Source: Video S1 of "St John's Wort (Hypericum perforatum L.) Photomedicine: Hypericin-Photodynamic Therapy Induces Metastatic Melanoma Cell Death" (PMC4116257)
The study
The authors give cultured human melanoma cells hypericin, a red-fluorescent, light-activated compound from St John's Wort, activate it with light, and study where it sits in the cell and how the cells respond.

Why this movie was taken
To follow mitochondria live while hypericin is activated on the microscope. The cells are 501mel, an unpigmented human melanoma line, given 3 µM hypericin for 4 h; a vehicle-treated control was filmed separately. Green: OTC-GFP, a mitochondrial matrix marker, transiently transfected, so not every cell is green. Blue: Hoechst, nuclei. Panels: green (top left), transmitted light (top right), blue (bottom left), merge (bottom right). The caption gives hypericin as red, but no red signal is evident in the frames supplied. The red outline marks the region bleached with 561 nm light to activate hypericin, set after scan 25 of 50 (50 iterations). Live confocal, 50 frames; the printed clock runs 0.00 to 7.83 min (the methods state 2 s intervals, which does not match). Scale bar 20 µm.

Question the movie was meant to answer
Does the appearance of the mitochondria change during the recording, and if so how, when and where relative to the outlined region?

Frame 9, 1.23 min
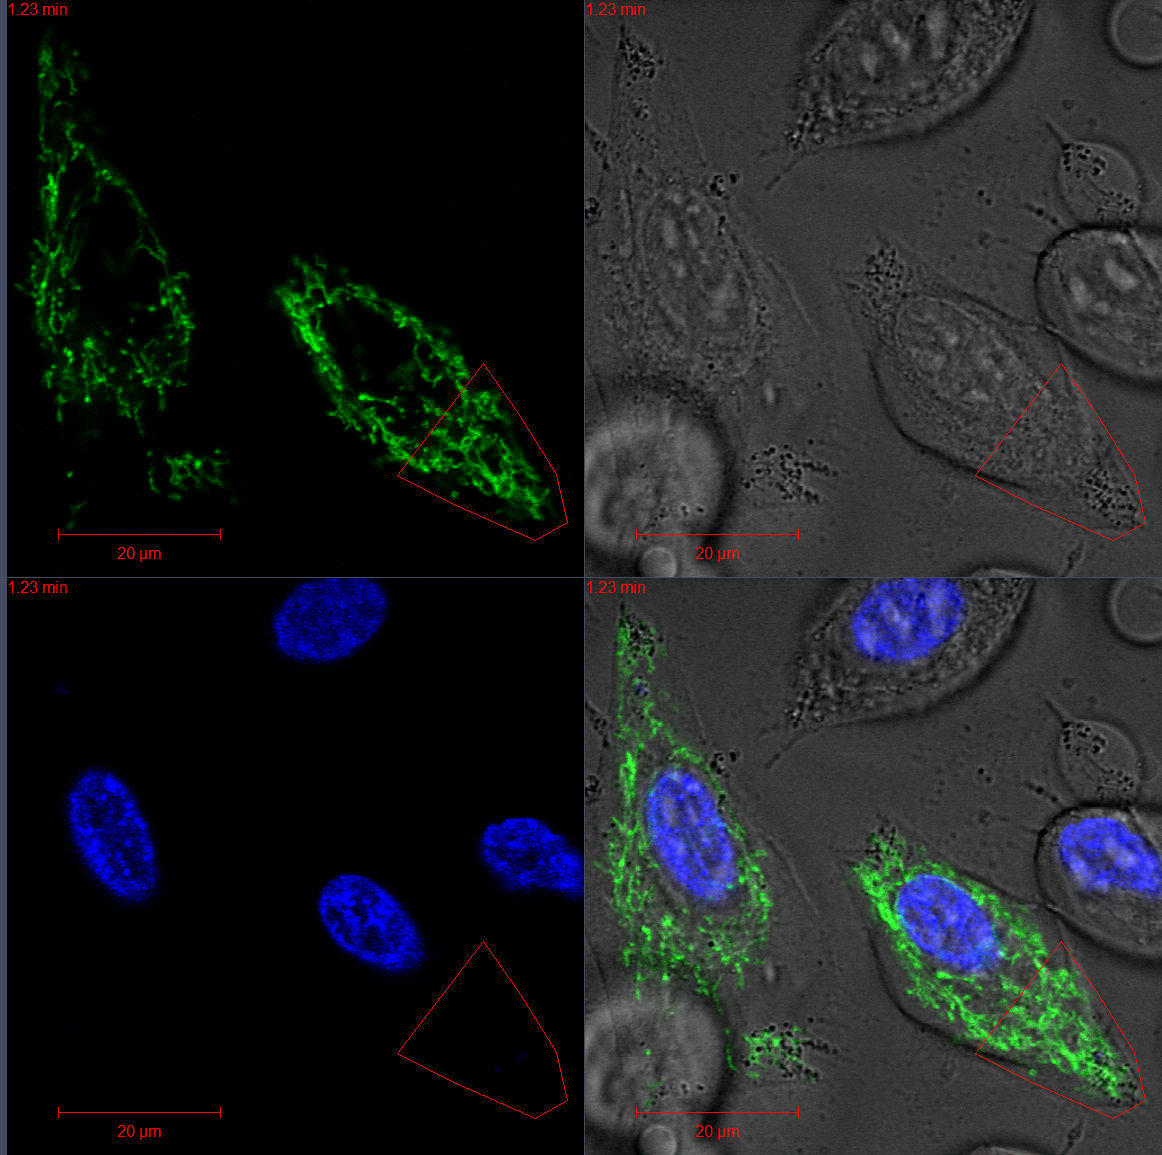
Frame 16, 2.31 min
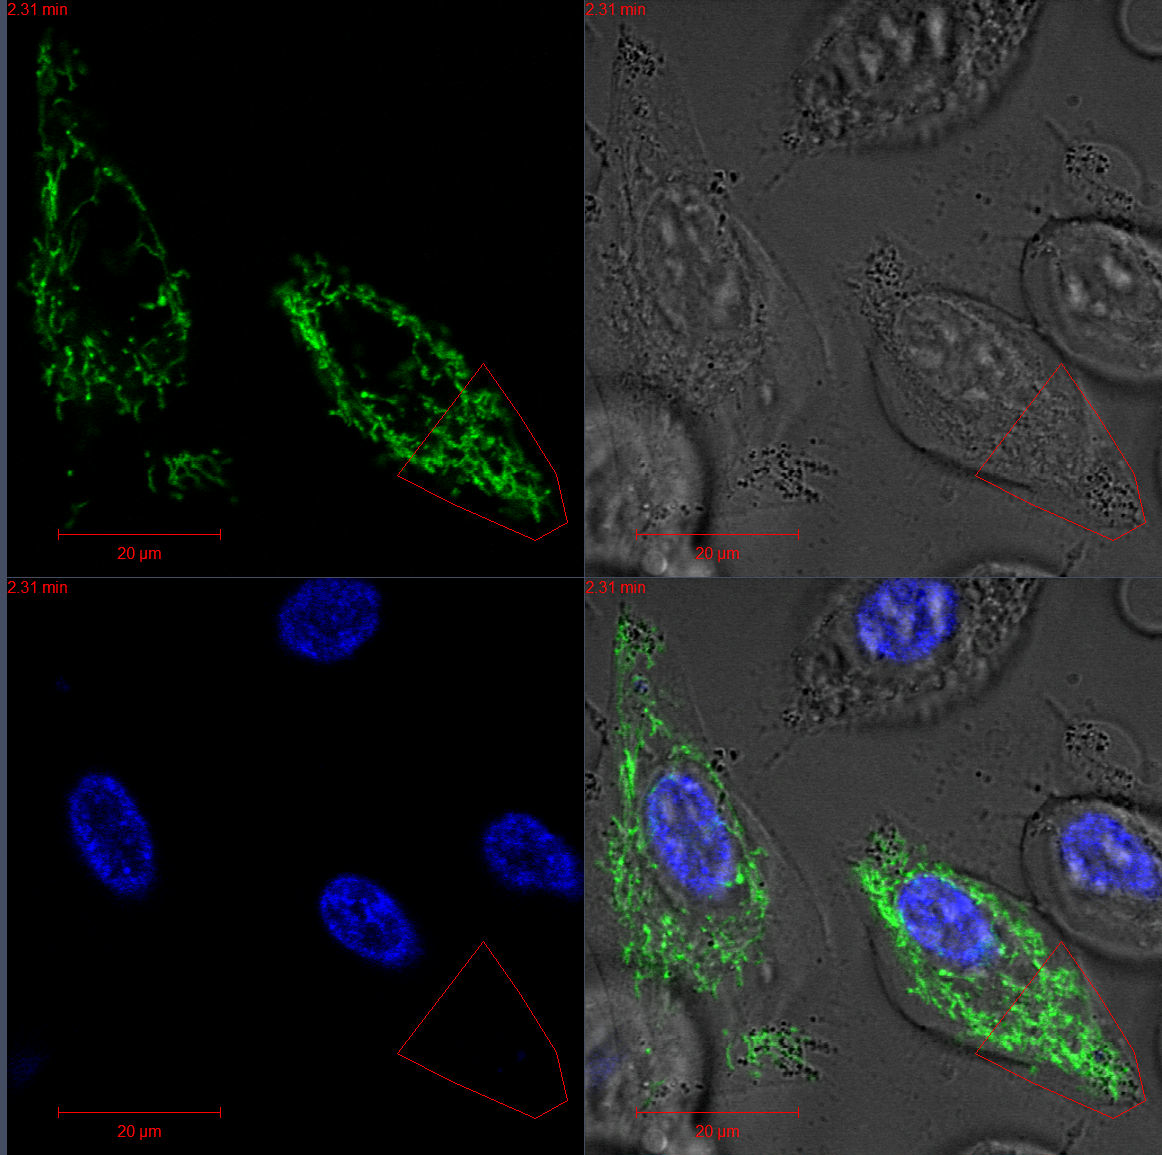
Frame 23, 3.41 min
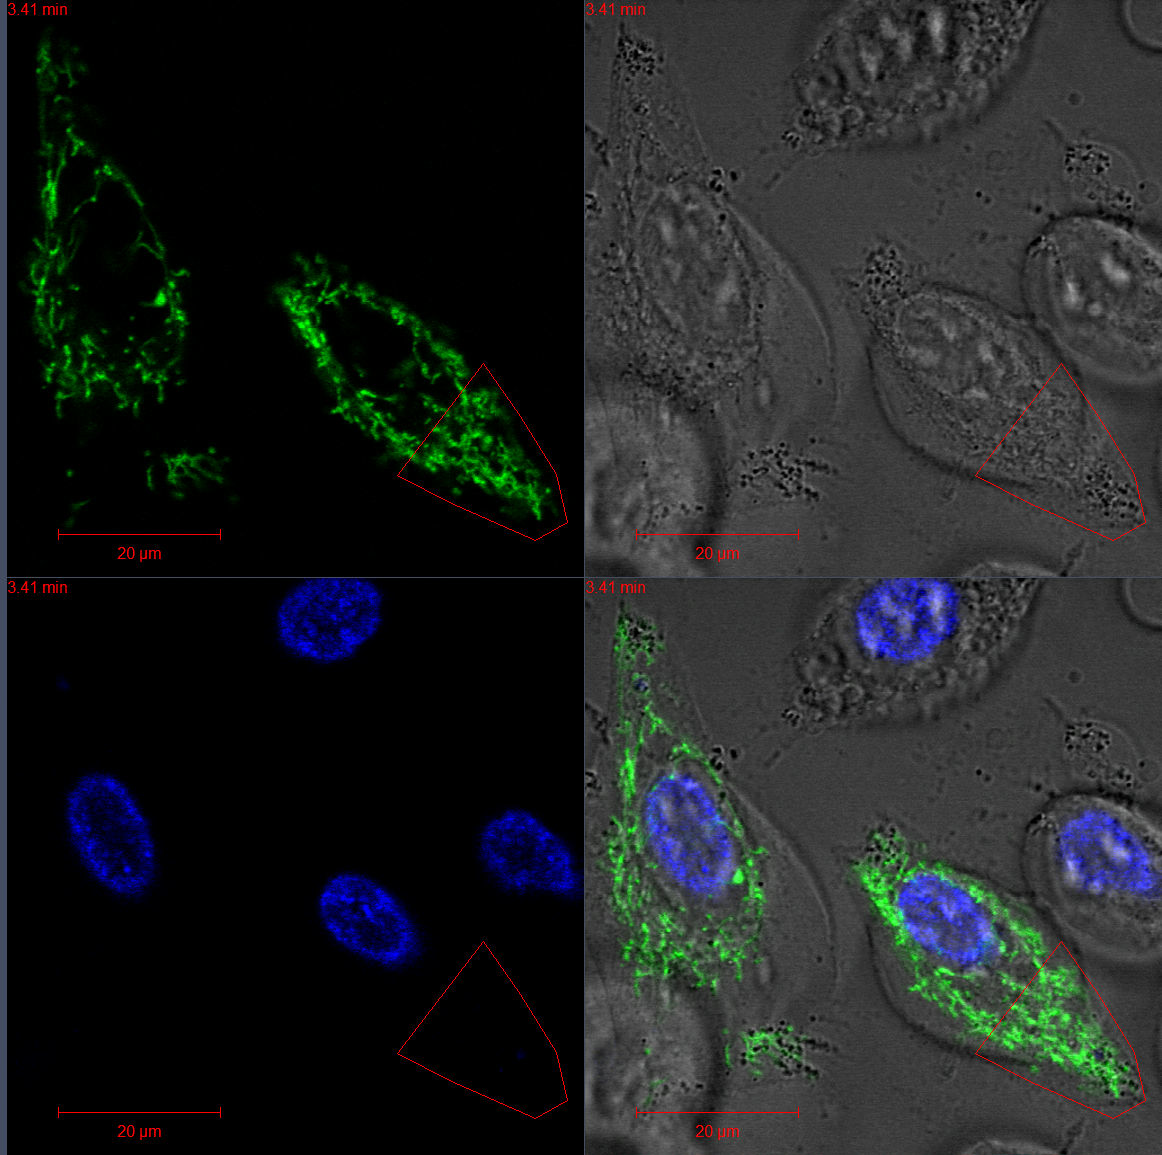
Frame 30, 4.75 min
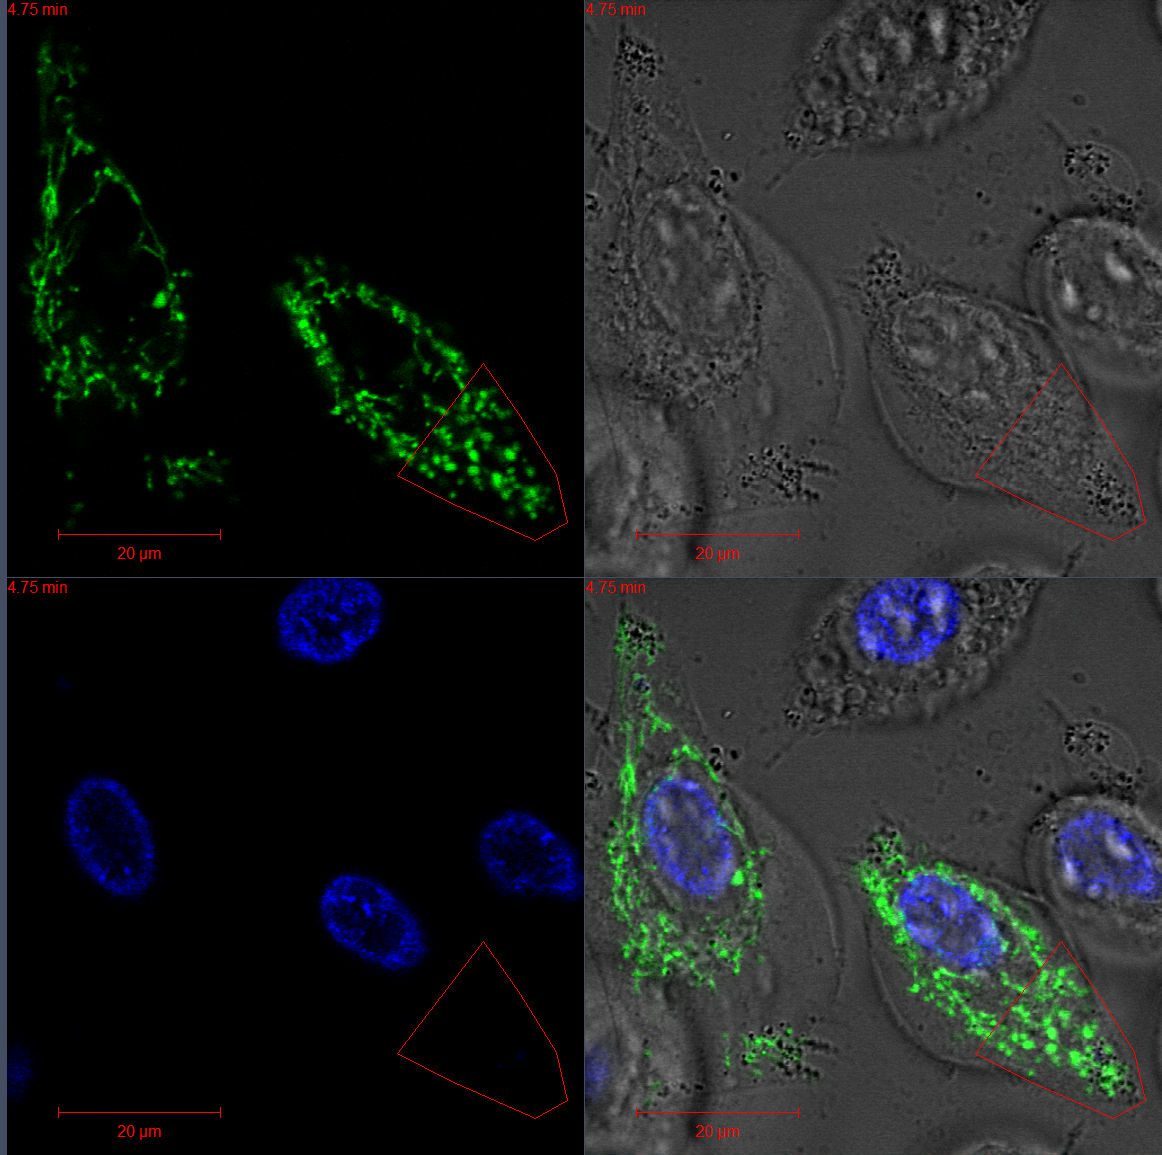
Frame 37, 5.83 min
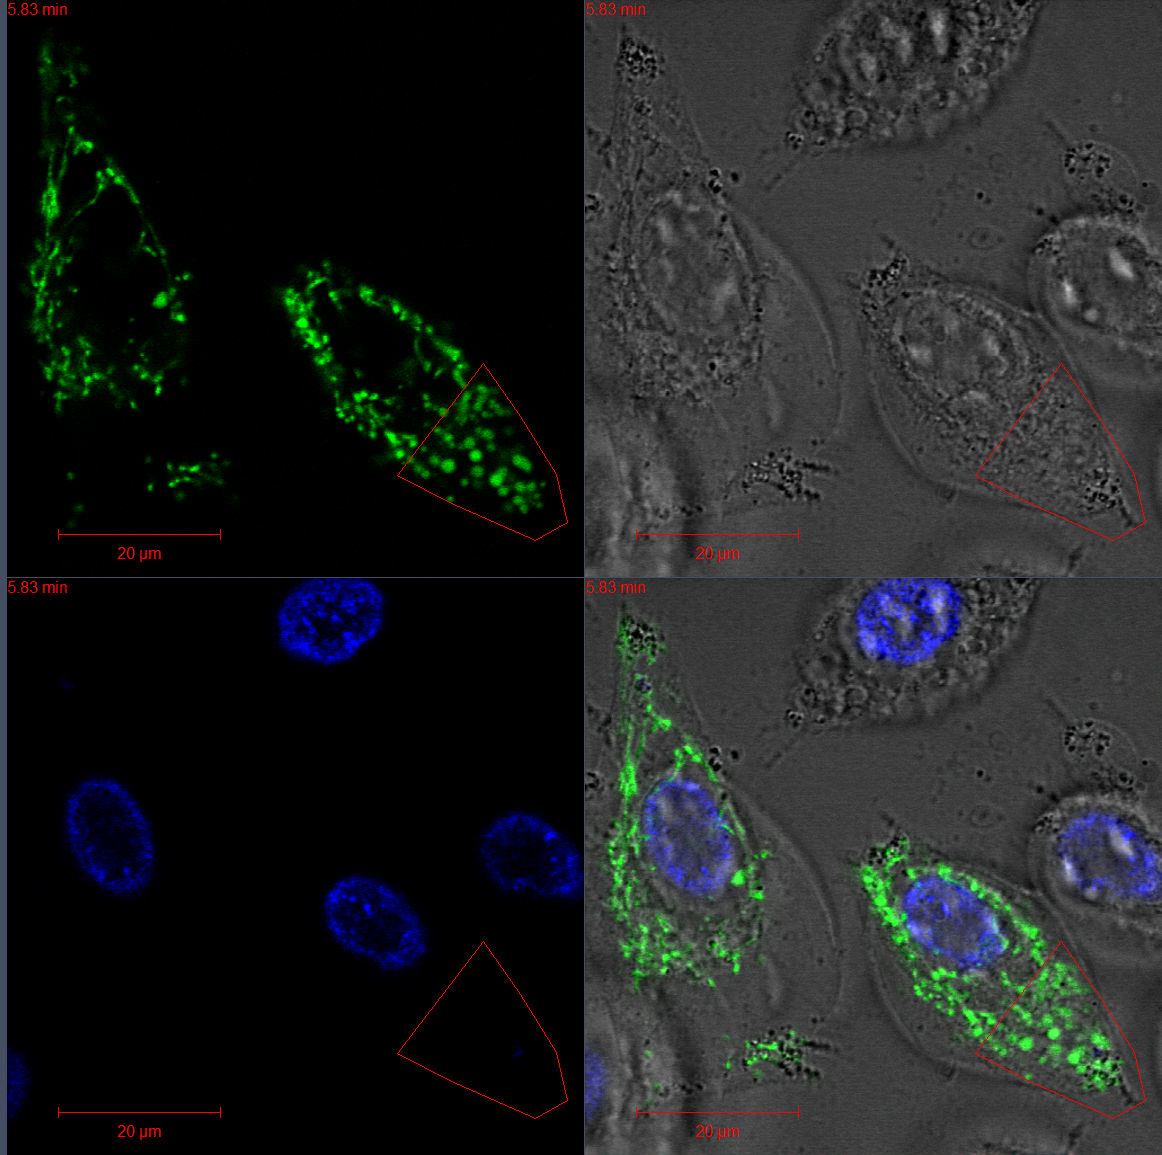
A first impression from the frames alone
Hoechst dips when the upper cell slackens, then returns as coarse foci, while other nuclei mostly keep fading. Seen: the upper cell's nucleus is bright and fairly even to 1.08 min, then dims at 1.23 min, the scan in which the cell slackens. It stays dim to about 2.3 min, brightens again from about 2.5 min with coarse foci and a rim, and ends as the brightest nucleus. The target's and labelled neighbour's nuclei mostly fade. Bleaching alone cannot give recovery. Inference: if the surface membrane failed, ion changes could first loosen chromatin and displace dye, then leftover medium dye could enter or dye efflux could stop. Nuclear tilt or vertical movement is the main rival. This would be an internal clue to membrane failure, which the notes leave unmeasured.

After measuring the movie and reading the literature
One nucleus stops fading and grows bright clumps
When one drug-treated melanoma cell loses its sharp outline under the microscope light, its DNA stain drops and evens out, then stops fading while bright clumps and dark gaps form over minutes; this full sequence was seen in 1 of 7 nuclei measured, and its cause was not tested.

The claim that survives is narrow: 1 of 4 hypericin-loaded nuclei, and 0 of 3 control nuclei, shows the full sequence. The tests that would establish its cause, an impermeant dye, a z-stack and Hoechst-free medium, cannot be run on these files.

The upper cell lies outside the region later bleached. Between frames 8 and 12 its outline loses contrast, its cytoplasm turns granular and its nucleus rounds and shifts. In the same scans its Hoechst falls 27%, more than twice as fast as in the other nuclei, and becomes unusually even. A rounder, thicker nucleus puts less DNA in each slice, so swelling or a changed section is enough to explain the dip.

From frame 12 its mean stays flat near 90 while the others keep dimming. 'Brightens again' is therefore too strong for the nucleus as a whole. Its clumps do brighten, 117 to 176, while the gaps fall from 82 to 36. They return to their starting brightness rather than exceed it. The other nuclei also gain contrast and sharpen in place, but their clumps dim.

Two checks went against a stronger reading. First, the halt in fading is not specific. The target nucleus also stops fading after frame 38, but so do 2 of 3 untreated nuclei in Video S2, both cut by the frame edge, as is the upper nucleus. One of these even has a brightening spot, although its dark areas do not empty. Second, the target's drop at frames 36-38 is shared by its neighbours, so it does not repeat the upper cell's dip, and its clumps do not brighten.

My leading account, at about 40%, is that the upper cell broke down from light damage, its nucleus swelled, and its chromatin then compacted. Vertical movement or tilt of the nucleus is nearly as likely, about 35%. Only the pixel changes are seen. Membrane failure, ion entry and dye entry are untested; the authors' flow cytometry shows that most 501mel cells leak by 30 minutes, which is context, not proof for this cell. The methods do not say whether Hoechst was washed out.

The passages and figures read do not report it. The nearest opened paper, PMC2362416, already describes swollen nuclei with re-clumped chromatin after high-dose hypericin photodamage in fixed cells. Granulated nuclei after another sensitiser and compaction by divalent ions or ATP loss are also known. What is left as new is the live, minute-scale order of events in a single nucleus: modest interest, unreplicated.

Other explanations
(1) Nuclear tilt or vertical movement, about 35% as the main cause of the whole sequence, and more likely than not a contributor to the dip. For: shape and centroid jump at frame 9; an untreated nucleus shows a flat mean and a rising bright spot, so section changes may mimic much of this. Against: after frame 12 centroid and shape barely move, and gaps empty as clumps brighten, which the control nucleus does not show. In-place sharpening does not discriminate, since target and left show it too.
(2) Slower bleaching or refill from outside the slice in damaged chromatin, about 15%: explains flat means, not brighter clumps alone.
(3) Ordinary decelerating bleaching, about 8%: the main control nucleus slows too, but has 0 of 38 windows flatter than -0.25%/frame, as do left and right; upper has 24 and target 2.
(4) Display gain, saturation or splicing, about 2%: simultaneous nuclei behave differently; no duplicate frames. There is a shared 10% drop at frames 36-38 in left, right and target, cause unknown.
(5) Black-level clipping explains part of the contrast rise in all nuclei, not the absolute brightening.
The 561 nm outlined bleach came after scan 25, so cannot cause the upper event; scanning light acting on hypericin is a plausible cause (inference).

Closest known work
Nearest: PMC2362416 (passages opened). Same: hypericin plus light, high-dose necrosis, swollen nuclei with pale, unevenly dispersed chromatin and condensed perinucleolar rings. Differs: leukaemic cells, fixed Giemsa at 5 h. Left as new: only the live minute-scale order in one nucleus.
PMC4284736 (passages opened): ZnPc photodamage, HeLa 'granulated nuclei' with condensed granules, PI-positive at once; fixed, hours later.
PMC3694102 (passages opened): ATP depletion, or Ca2+/Mg2+ in permeabilised HeLa, compacts chromatin; a mechanism for clumps, no phototoxicity.
PMC4635527 (passages opened): ischaemia-like stress gives rim condensation and DNA-sparse voids at 1 h; different cause.
PMC3599614 (passages opened): live Hoechst imaging of dying neurons; the passages read show no such sequence.

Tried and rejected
Fade arrest as a marker of membrane failure: withdrawn after 2 of 3 control nuclei also plateaued. Target dip and nuclear shrinkage at frames 36-38 as a repeat of the upper event: withdrawn, since left and right fall equally. CV and rim/core as special to the upper cell: rise in all four. In-place sharpening as evidence against tilt: also in target and left. Whole-nucleus recovery: slope not clearly above zero. Blue rise beside the upper nucleus: box overlaps the nuclear margin. Right-nucleus late disc rise: mask fragments. Left and right DIC edge boxes include neighbouring outlines, so slackening times there were not assigned. Green in the target nucleus (2.8 to 3.9 grey) is suggestive only.

